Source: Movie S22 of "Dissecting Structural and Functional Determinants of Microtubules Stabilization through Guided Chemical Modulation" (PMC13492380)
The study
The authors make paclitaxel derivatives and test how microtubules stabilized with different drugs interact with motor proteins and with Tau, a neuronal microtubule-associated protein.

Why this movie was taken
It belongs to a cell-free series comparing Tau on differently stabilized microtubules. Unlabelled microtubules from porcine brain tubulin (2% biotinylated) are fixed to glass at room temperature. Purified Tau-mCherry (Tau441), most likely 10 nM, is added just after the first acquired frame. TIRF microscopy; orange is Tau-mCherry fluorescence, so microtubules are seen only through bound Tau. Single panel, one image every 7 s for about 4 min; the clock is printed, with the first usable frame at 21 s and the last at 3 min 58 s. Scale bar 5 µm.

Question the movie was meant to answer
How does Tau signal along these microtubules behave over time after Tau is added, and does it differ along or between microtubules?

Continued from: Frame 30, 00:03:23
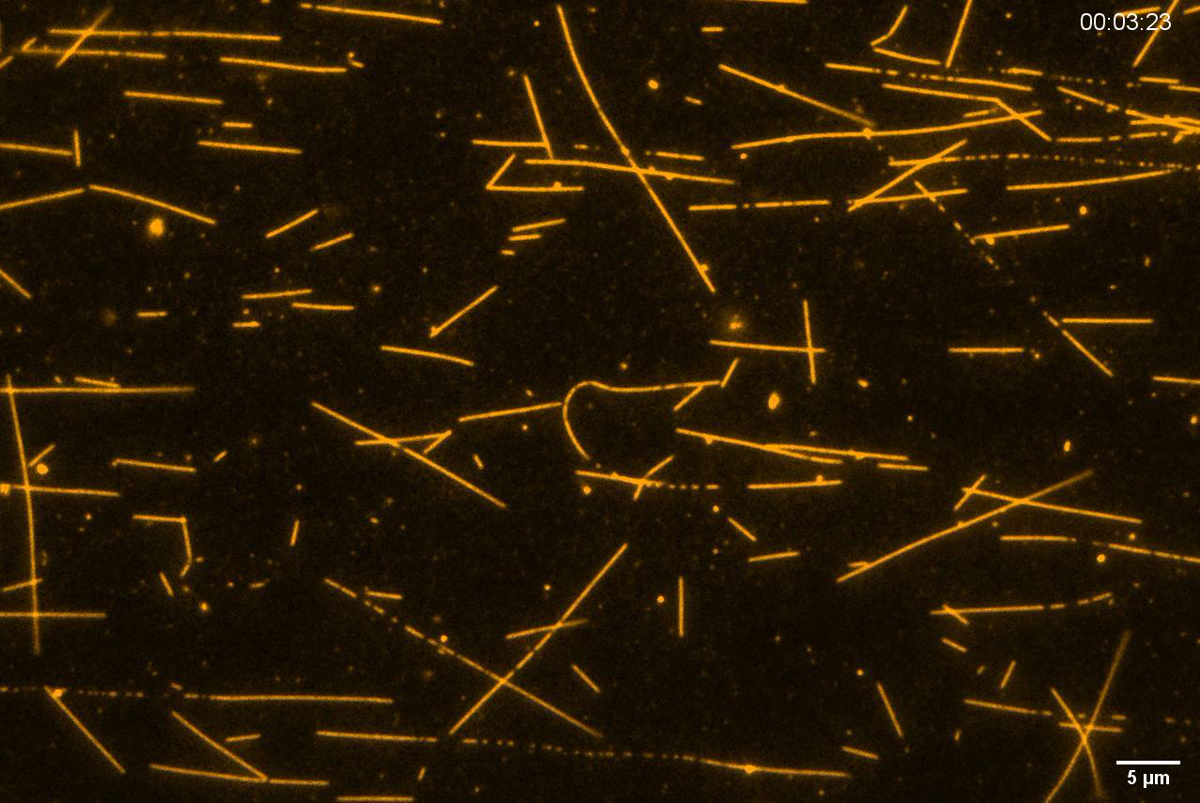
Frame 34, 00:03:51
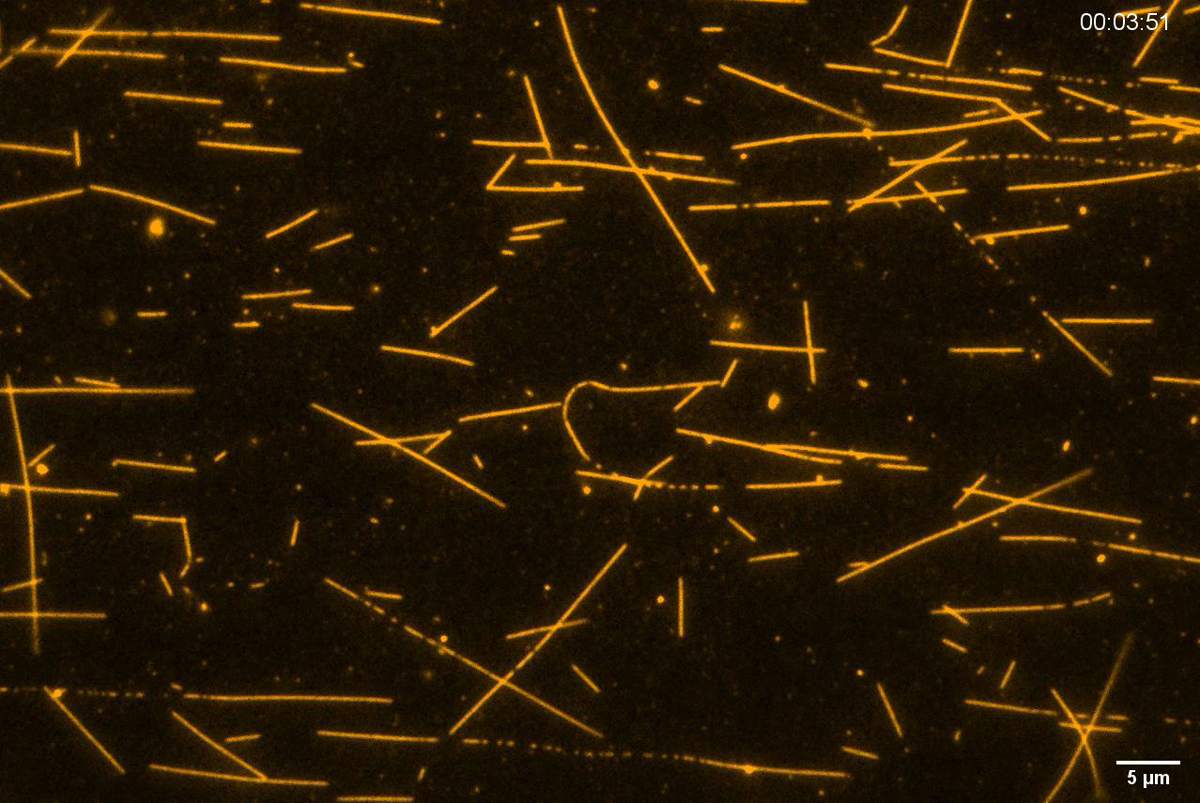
Tau now gains new lattice slowly, mostly because the microtubules that were filling fastest are complete; what growth remains is at the borders of dense stretches. The sparse diagonal microtubule at upper right shows it best: at 3:23 short dashes sit just above its filled lower end, and step by step they lengthen and merge with it, so the filled stretch reaches slightly farther up the filament. Its nearly empty middle gains no lasting patch. Adding beside existing Tau while skipping bare lattice on the same microtubule fits cooperative patch-edge growth, though a gradual change in lattice affinity along the filament would look similar.

At lower right, dashes on a partly covered microtubule also lengthen, so an apparently short filament can be the Tau-dense part of a longer one. Elsewhere Tau largely holds its pattern. Much of the beaded microtubule at upper right and the middle of the long bottom one keep their gaps, and the dashed horizontal one right of the long diagonal keeps its main break. Continuous microtubules hardly brighten, so binding there probably balances release, although detector or display saturation could hide a small gain.

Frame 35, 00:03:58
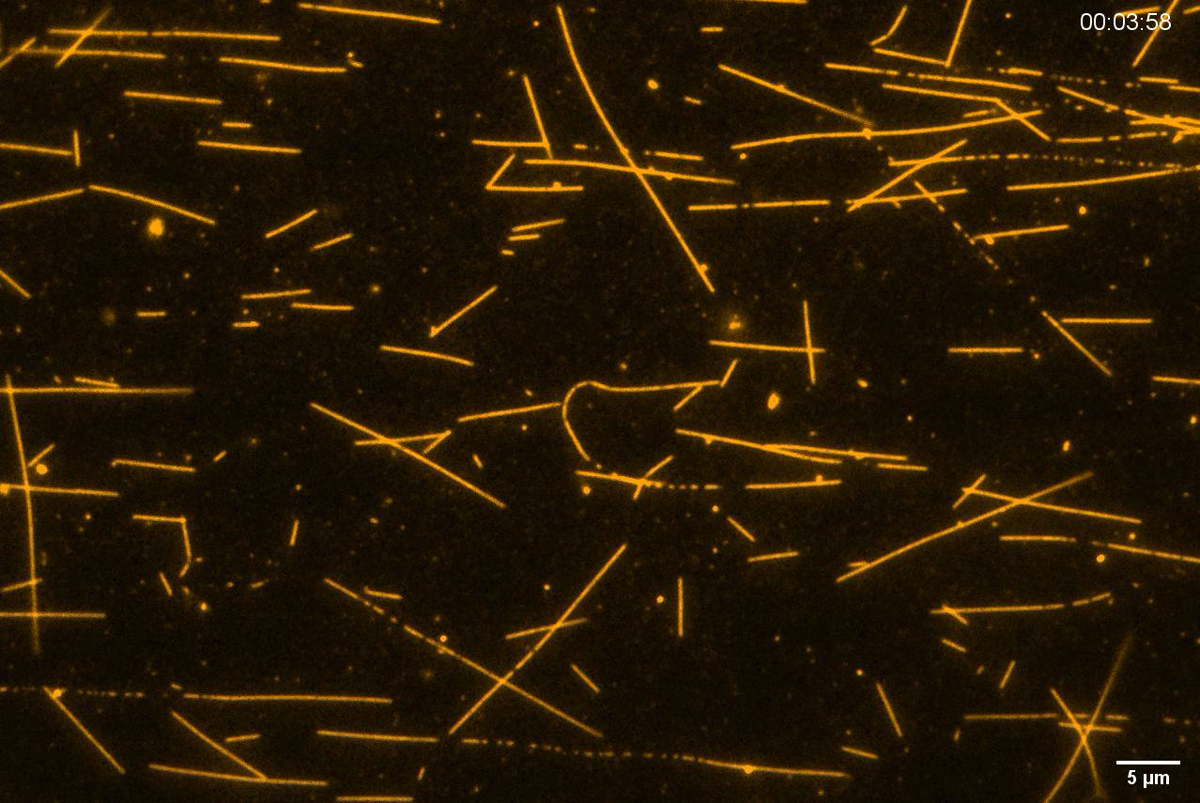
Tau coverage changes very little in these last 7 s: filled stretches, sparse regions and most remaining breaks keep their pattern, so spreading is slow but has not clearly stopped. The one obvious change is mechanical. The Tau-dense part of a microtubule at lower right swings: its left end moves about 1.2 µm while its right end, in line with a row of Tau dashes, stays put. The filament was bent where dense and sparse Tau meet and is now nearly straight, so it probably came loose from the glass on the left and was moved by thermal motion or flow. It stays visible along its whole length, so Tau travels with the lattice.

Over the movie, Tau loaded quickly onto many microtubules, then dense patches lengthened at their edges until some filaments were fully covered, while other spotted stretches hardly changed, sometimes on the same filament as dense ones. Cooperative growth from patch edges on an uneven lattice is the likeliest explanation. Tau-mCherry alone cannot reveal lattice spacing, however, and the drug's contribution needs comparison with other stabilizers.

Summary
Purified Tau-mCherry loads from solution onto drug-stabilized microtubules held on glass. By 21 s many filaments carry nearly continuous Tau, while several long ones carry rows of spots. Until about 1:03, Tau mainly intensifies where it already is. From about 1:03 to 3:23, dense patches lengthen into bare gaps: the long diagonal at top centre and the looped microtubule's tail go from dashed to continuous. Other stretches, in the middle of the bottom microtubule and much of the upper-right diagonal, keep separate spots. By 3:51–3:58 Tau density on covered lattice is near a plateau, while coverage still creeps up slowly.

Tau binding cooperatively beside Tau already present is the likeliest mechanism. On the long diagonal, gaps of 1–2 µm close from their edges at roughly 5–10 nm per second per edge, and their centres stay dark until the edges arrive. Independent binding throughout a gap would not give that order. Some free ends swing in and out of the TIRF layer, which changes their signal without implying Tau loss.

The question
The movie answers most of this. Tau signal rises quickly, then coverage extends more slowly, with no lasting Tau loss seen (21 s, 1:03, 1:59, 3:23, 3:58). Tau also clearly differs between microtubules and along single ones. At 3:58 the bottom microtubule has dense stretches on both sides of a spotted middle, and the upper-right diagonal's longest filled stretch is at its lower end.

The pattern matches Tau envelopes, which in other work form on taxol-stabilized microtubules at nanomolar Tau (PMC13128492), but Tau-mCherry alone shows neither lattice spacing nor exchange of single molecules. Two companion movies help. One, probably 40 nM Tau, shows this same field, and the sparse stretches fill within about a minute, so they can bind Tau. Another, probably 10 nM Tau on paclitaxel microtubules, shows only scattered short patches after 4 min. This suggests that the stabilizer matters, but it is one field each and the drug assignments (FTX2 here) rest on file order.

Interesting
1. Starting spots do not predict filling. At 28 s the long diagonal and the upper-right diagonal carry similarly spaced spots, yet only the first fills completely, and gaps under a micrometre persist on the beaded upper-right microtubule while gaps of 1–2 µm close elsewhere. Local lattice state or uneven drug occupancy could decide whether a patch grows. I am confident of the pattern but not its cause; cryo-EM or a lattice-spacing probe could test it.

2. Sparse lattice is limited by Tau concentration rather than unable to bind. After the probable step to 40 nM, the bare middles of the upper-right diagonal and the bottom microtubule fill into continuous lines. Confidence is moderate, because the concentration is inferred. Measuring edge speed at several Tau concentrations, or with a Tau mutant defective in cooperativity, would test a threshold for growth.

3. The looped microtubule's bend is nearly continuous by 1:03, well before its straighter tail (about 3:23). Curvature might favour Tau, but this is one filament and many straight ones fill early, so confidence is low. Bending microtubules by flow before adding Tau would test it.

